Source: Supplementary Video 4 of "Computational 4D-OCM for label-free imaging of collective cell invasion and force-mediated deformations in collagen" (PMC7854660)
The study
The authors develop label-free, time-lapse 3D optical coherence microscopy (OCM) to follow multicellular spheroids in dense collagen I gel (6 mg/mL), without fluorescent labels or marker beads for the imaging.

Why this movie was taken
It shows one spheroid mixing adipose stromal cells from obese (ob/ob) mice with MCF10AT1 premalignant human breast epithelial cells (1:1), imaged from just after embedding. Cells are separated from collagen by fluctuations of the scattered signal between rapid repeat scans; collagen displacement is computed by image registration against the first time point. (a) Top-down projection of the cell signal; colour is depth relative to the spheroid centre (-100 to +100 µm). (b) Top-down rendering: spheroid grey, coloured arrows for collagen displacement (0 to 7.5 µm; arrow lengths exaggerated). (c) Same rendering, isometric view; the flat face is where the spheroid meets the coverslip. Clock in HH:MM, 00:00 to 24:00, one frame per 40 min. Scale bar 200 µm; axes 937.5 × 937.5 × 473.4 µm.

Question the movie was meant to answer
How do the spheroid's shape and the surrounding collagen change over 24 h, if at all, and does any displacement differ by position?

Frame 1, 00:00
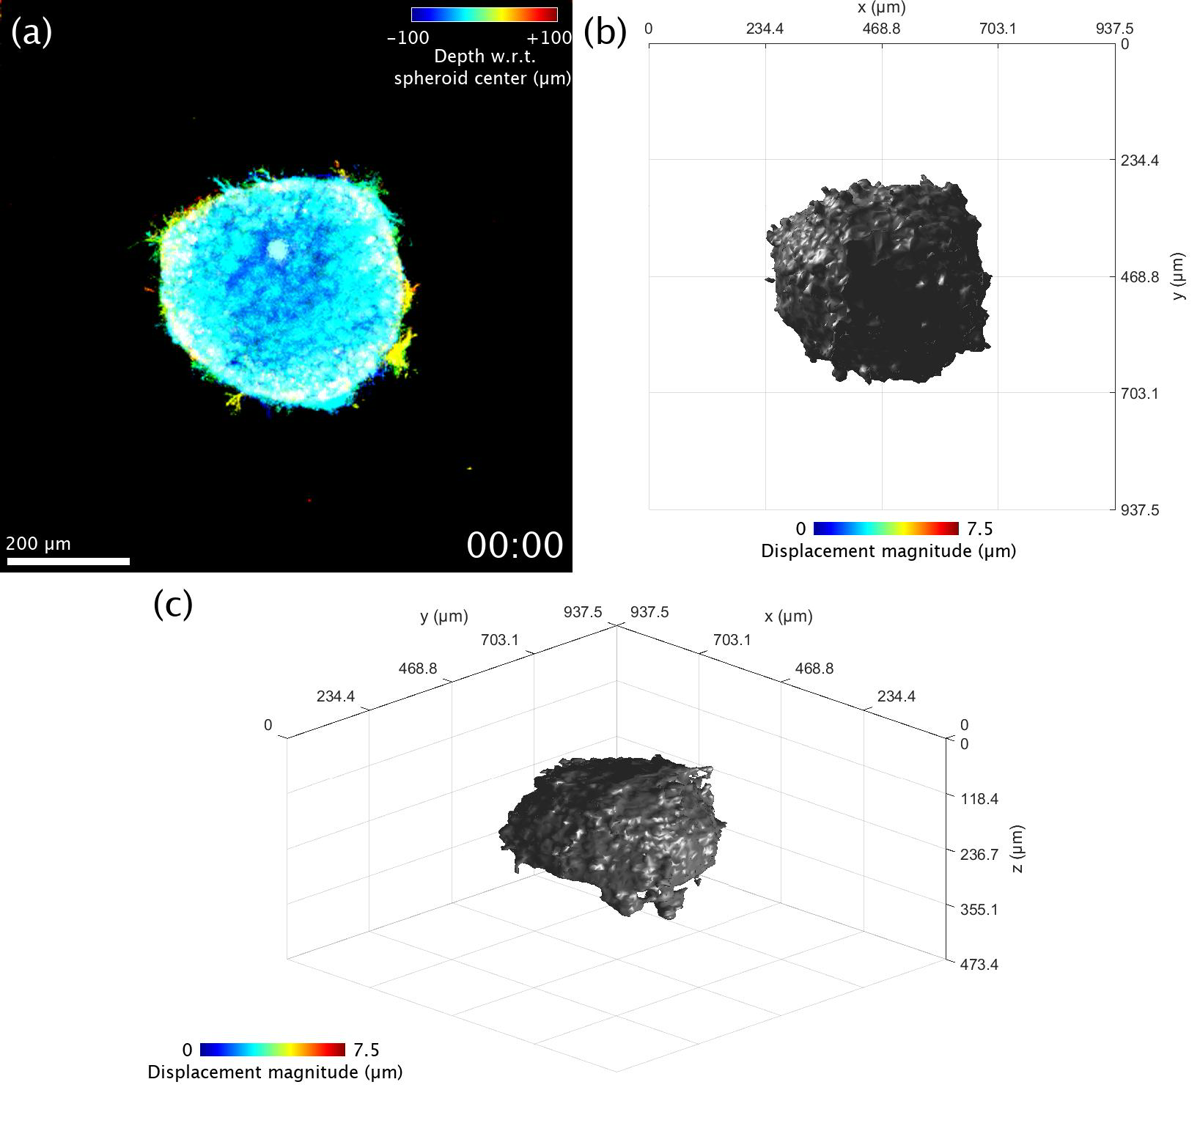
The spheroid is a packed mass of two cell types held by cell-cell adhesion: premalignant breast epithelial cells and obese-mouse adipose stromal cells, which in other work are often myofibroblast-like, contractile and matrix-remodelling. Around it lies dense collagen I, a fibrous network that cells grip through integrins. Actomyosin tension on those adhesions pulls fibres inward, and because fibres transmit tension over long distances, the gel can move well beyond the cells. Protrusions, aided by proteases, can then open paths for invasion. The experiment asks whether this mixed spheroid deforms its matrix and invades, and whether it does so equally on all sides. The cell signal comes from rapid motion inside living cells, so it cannot tell the two cell types apart.

Just after embedding, the spheroid is compact, roughly 400 µm wide, with a mostly smooth, rounded outline and no strands reaching far into the gel. Short spiky extensions already fringe the rim at several depths, with a larger tuft on one flank; these are probably early protrusions or loosely attached surface cells. The flat face against the coverslip gives the spheroid an asymmetric mechanical setting. No displacement arrows appear because this time point is the reference, so any tension already present is invisible.

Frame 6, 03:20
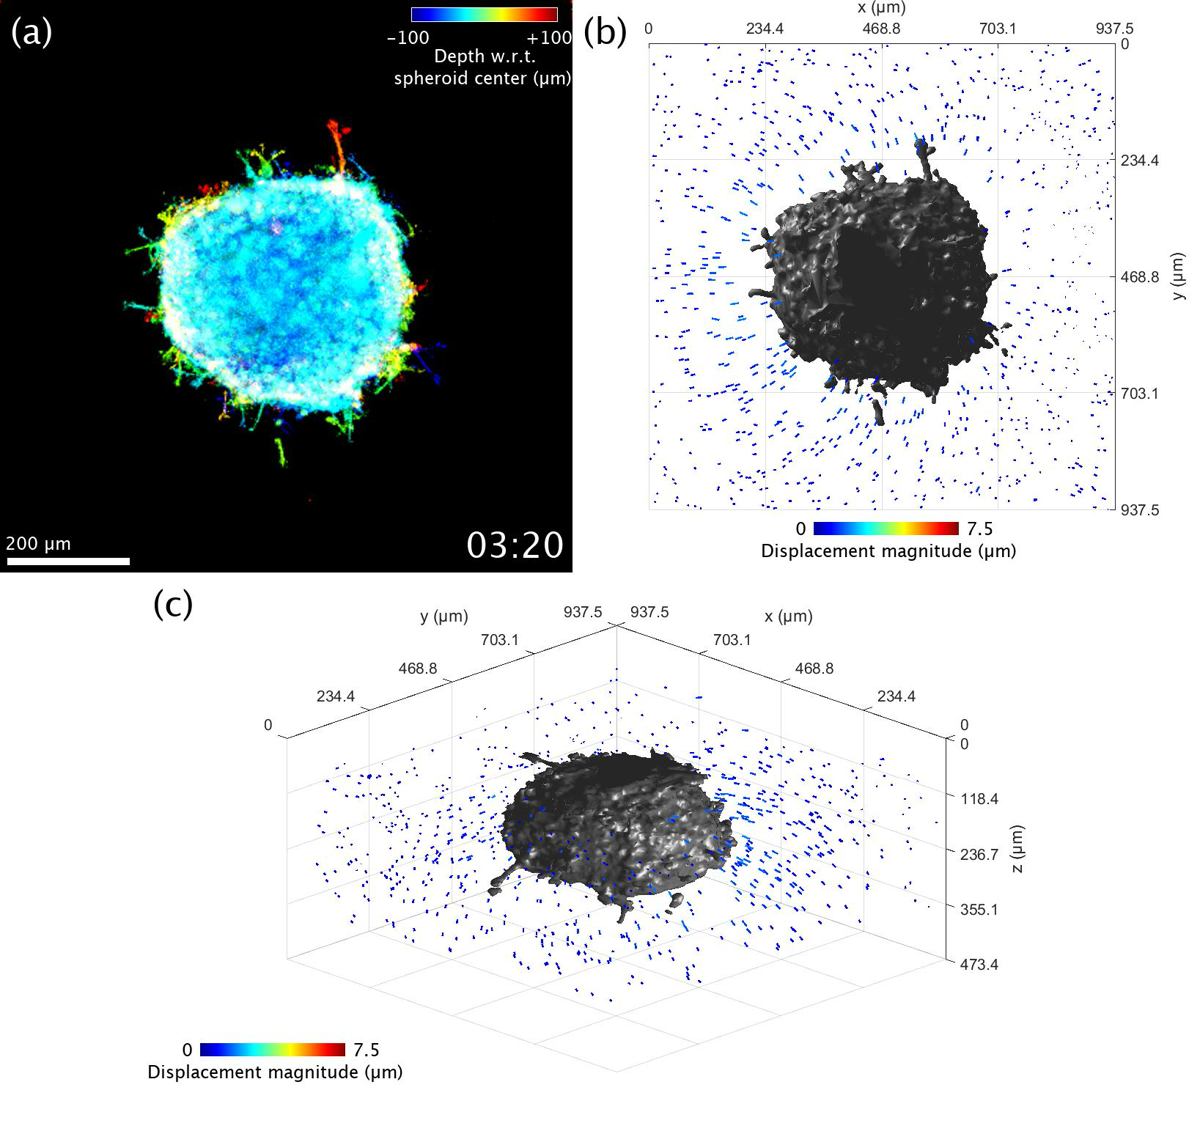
The spheroid has begun pulling its matrix inward and probing it at the same time. Collagen displacement builds steadily from barely detectable values, and its arrows are radial: the outer end of each stays fixed while the inner end grows toward the spheroid. That is inward motion, as expected if surface cells grip fibres and pull with actomyosin, and the opposite of what a swelling body pushing on its gel would give. The response is already uneven: gel beside one flank has moved roughly 1.5 µm, while gel beyond the opposite flank has mostly moved about 0.5 µm or less. Uneven adhesion, cell composition or gel anchorage could each explain this.

Individual cells extend thin processes at several depths, supporting the earlier reading of the spikes as protrusions. One lengthens progressively to about 100 µm, while another grows out within two hours and then withdraws, suggesting exploratory extension. A third now looks separated from the rim, either a departing cell or one whose tether is too faint to detect. The longest process does not lie where displacement peaks, so pulling is probably shared among many surface cells. The main body is about 420 µm wide, slightly wider than at the start.

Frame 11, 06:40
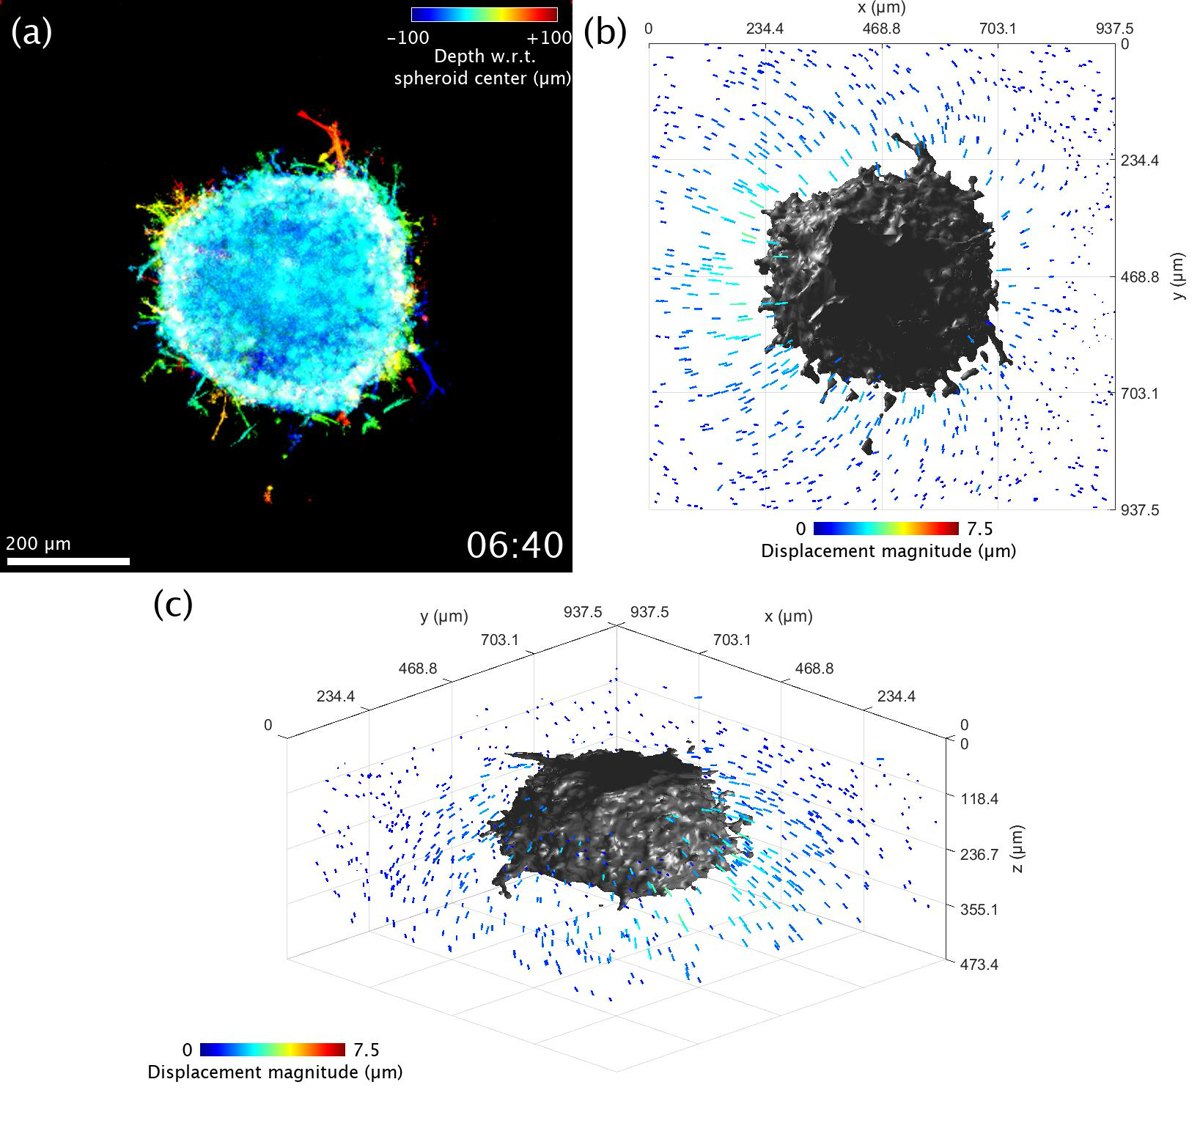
The spheroid keeps pulling its matrix inward while its own body widens slightly, and the load spreads outward. Collagen beside the most active flank has now moved about 3 µm. Gel far from the cells also shows clear radial displacement, as expected when fibres carry tension over long distances. The weaker flank has begun to move its adjacent gel by roughly 1-1.5 µm, so the asymmetry is one of degree. Collagen near the coverslip seems to move less, probably because the glass restrains it.

Surface cells extend more processes around the rim, and the main body reaches about 440 µm. Since the surrounding gel moves inward, this widening is not the body pushing its matrix away; rim cells are probably spreading into it. The longest process keeps its base and grows an angled tip, perhaps following or searching among fibres. The separated body shifts about 70 µm farther out, becomes more compact and changes depth. This favours a migrating cell over a mere tether, although the depth change is abrupt enough that its identity is not certain. Exploration has intensified, but multicellular invasive strands have not appeared.

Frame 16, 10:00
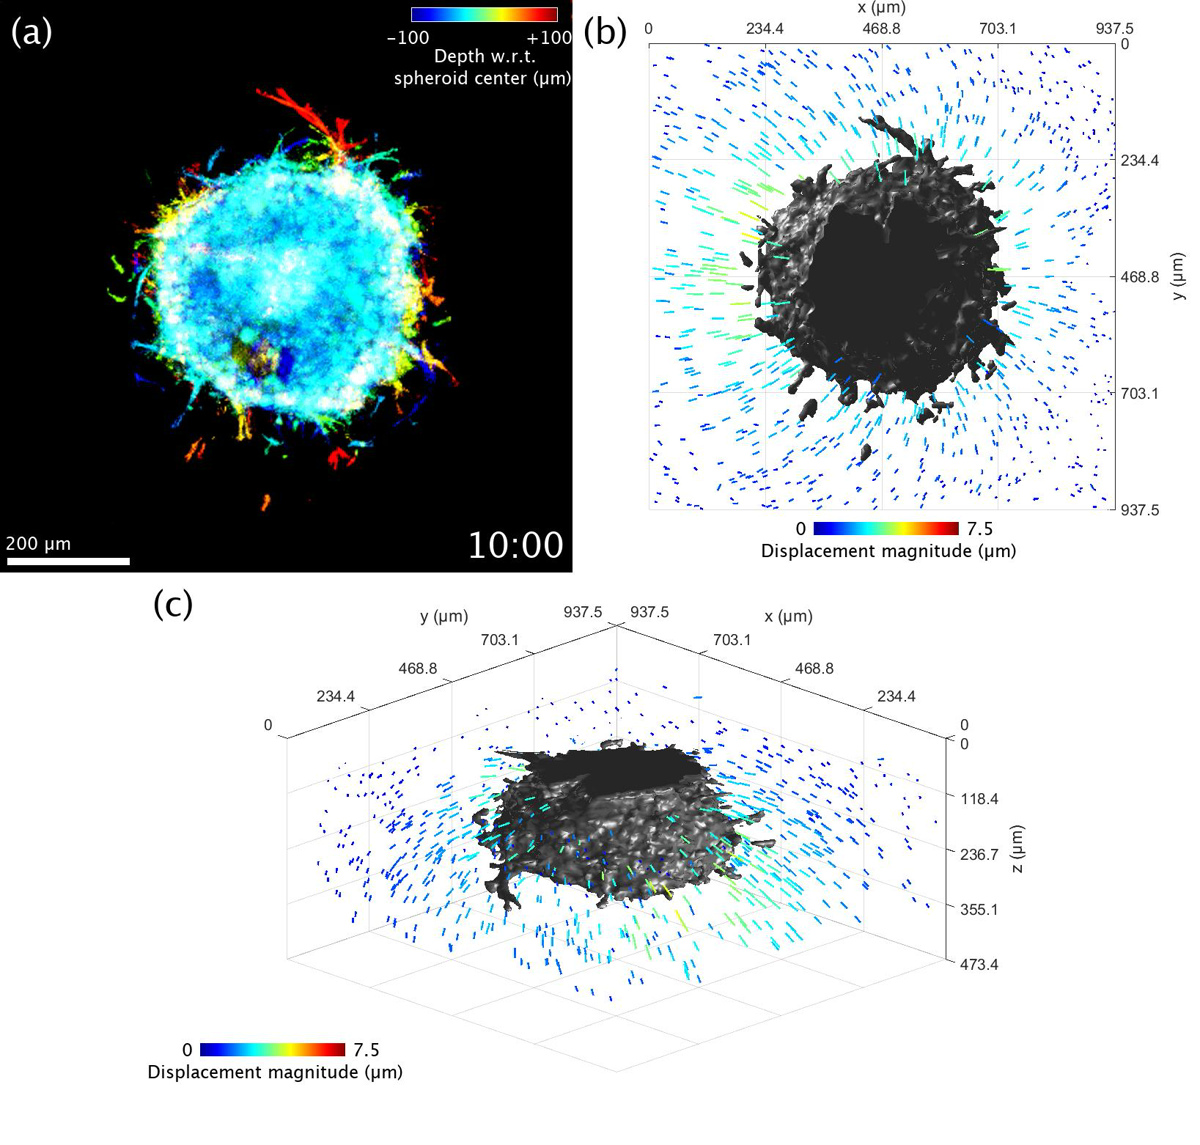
The mixed spheroid continues to tighten its hold on the matrix without contracting its own body, which has widened to about 465 µm. Collagen beside the leading flank has now moved about 4 µm. The weaker flank's gel typically reaches 2 µm, and about 3 µm at its strongest points, so pulling has spread around the spheroid while the side-to-side difference persists. Steady gain fits sustained actomyosin tension, perhaps with fibres beginning to remodel.

The flat contact face widens, so cells are probably spreading on the glass. The longest process extends to nearly 190 µm and starts to branch. It lies deep in the gel, far from the glass, so it must be advancing through collagen itself. Several more bodies lie just off the rim, probably departing cells or faintly tethered tips, while the earlier separated one has nearly stalled.

Inside the spheroid, one patch progressively loses its normal mid-depth signal from about 08:00. Deeper signal shows through on one side of it and glass-side signal remains on the other. A fluid-filled cavity, or dying cells with less internal motion, could cause this, as could optical shadowing.

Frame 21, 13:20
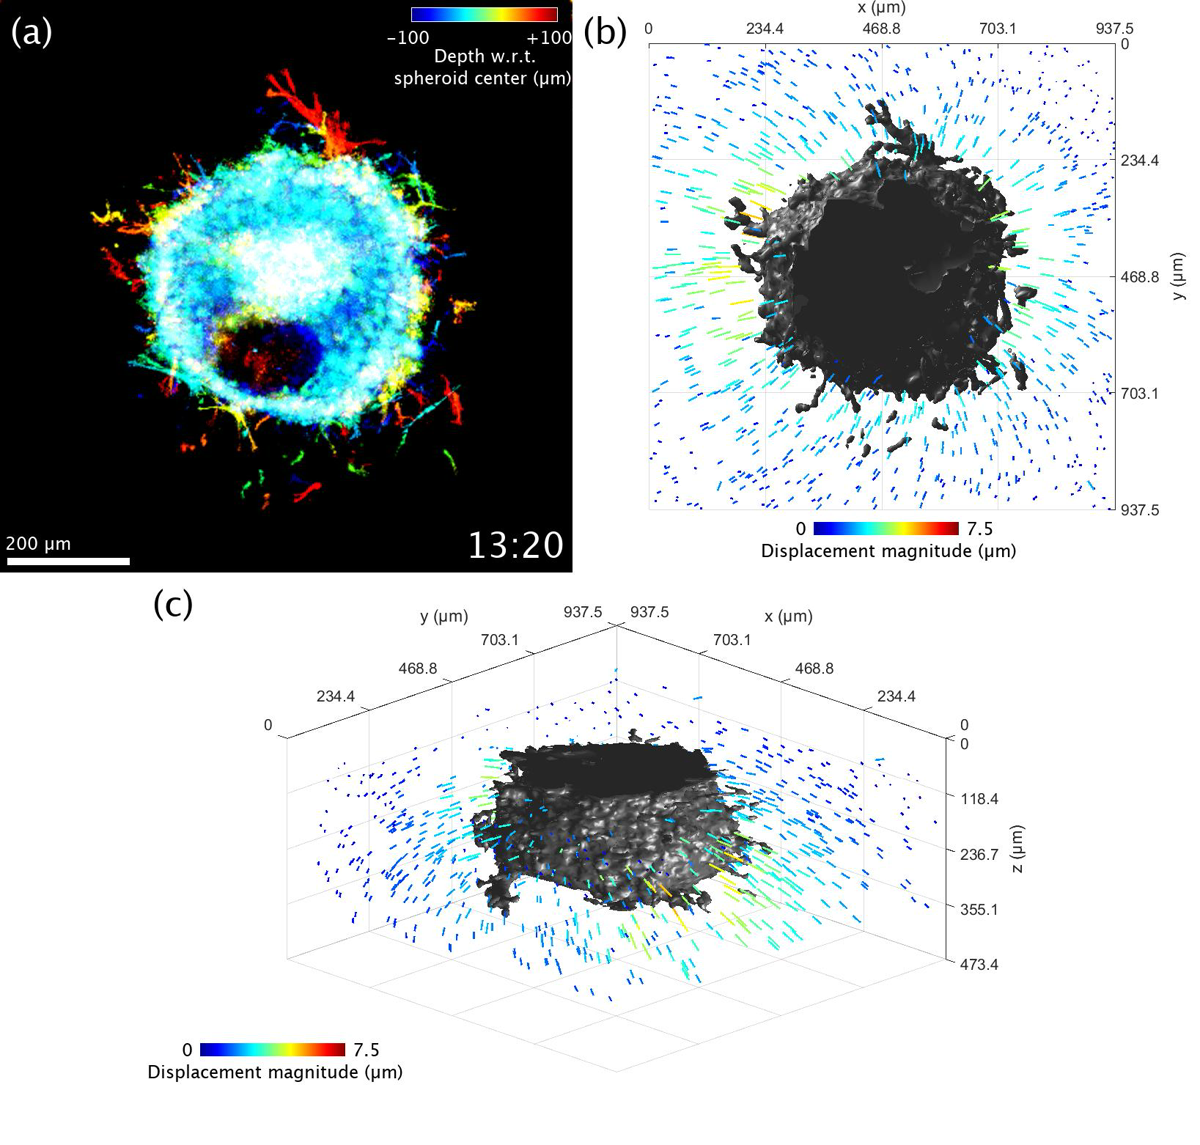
Single-cell invasion is now joining matrix pulling, which has slowed: typical collagen points gain only about 0.1 µm over this interval, against about 0.6 µm in the one before. The flank opposite the leader gains most, rising to roughly 3-3.5 µm, while the leading flank reaches about 4-5 µm. The body does not shrink, now about 495 µm wide, and its glass contact keeps widening.

Around the flank beside the altered interior, where displacement is low, more elongated bodies lie in the gel clear of the rim than on any other side. One, deep in the gel, can be followed outward for roughly 70 µm, forking and re-elongating as a migrating mesenchymal-like cell would, while the earlier separated body stays nearly still. Stromal cells are likely candidates, but this signal cannot identify them. The longest process thickens at its base and splays into several branches, perhaps as neighbouring cells join it.

The signal-poor patch has steadily enlarged to roughly 170 µm across. Sparse deep signal persists beneath it and a glass-side rim along one edge, which argues against simple shadowing. In another spheroid of this study, an interior that loses signal in the same way is also nearly empty of scattering, as a fluid-filled cavity would be. A cavity is therefore the leading reading here, with dying cells still possible.

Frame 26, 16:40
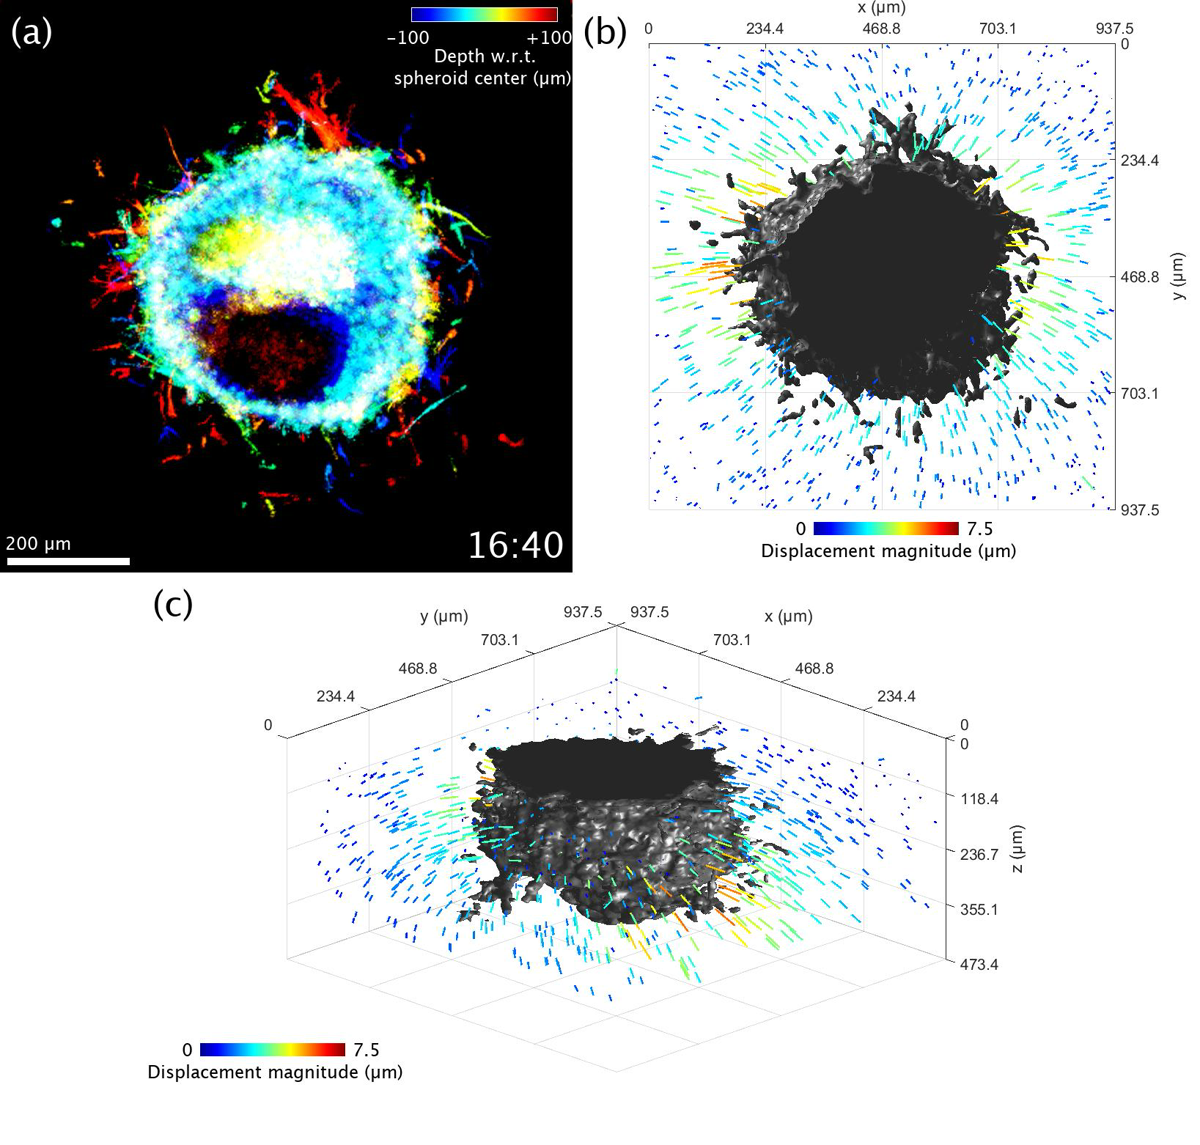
Invasion has spread from one flank to most of the rim while the spheroid keeps tightening its matrix. Many elongated bodies now lie just outside it at several depths, most numerous beside the signal-poor interior. Beside the leading flank, a forked process breaks up and leaves separate bodies in the gel, as if its tip cells had departed. The long deep tuft loses some tip branches but its trunk consolidates into a thick strand almost 200 µm long, with separate bodies near its tip. Several cells probably now share this path, which would make it a small collective strand rather than one process.

Collagen has moved about 5.5 µm at its peak beside the leading flank and 4-5 µm opposite, and typical values on these two flanks are now similar. The flank beside the signal-poor interior lags at about 2.5-3 µm, so the side shedding most cells is not the side pulling hardest. The largest motion lies away from the glass, and gel near the glass still moves little, consistent with restraint by the coverslip. The body does not shrink, and its contact face broadens further.

The signal-poor region widens to about 250 µm. Sparse signal persists on its far side from the glass, again weakening simple shadowing; a cavity remains the likelier reading, with dying cells possible.

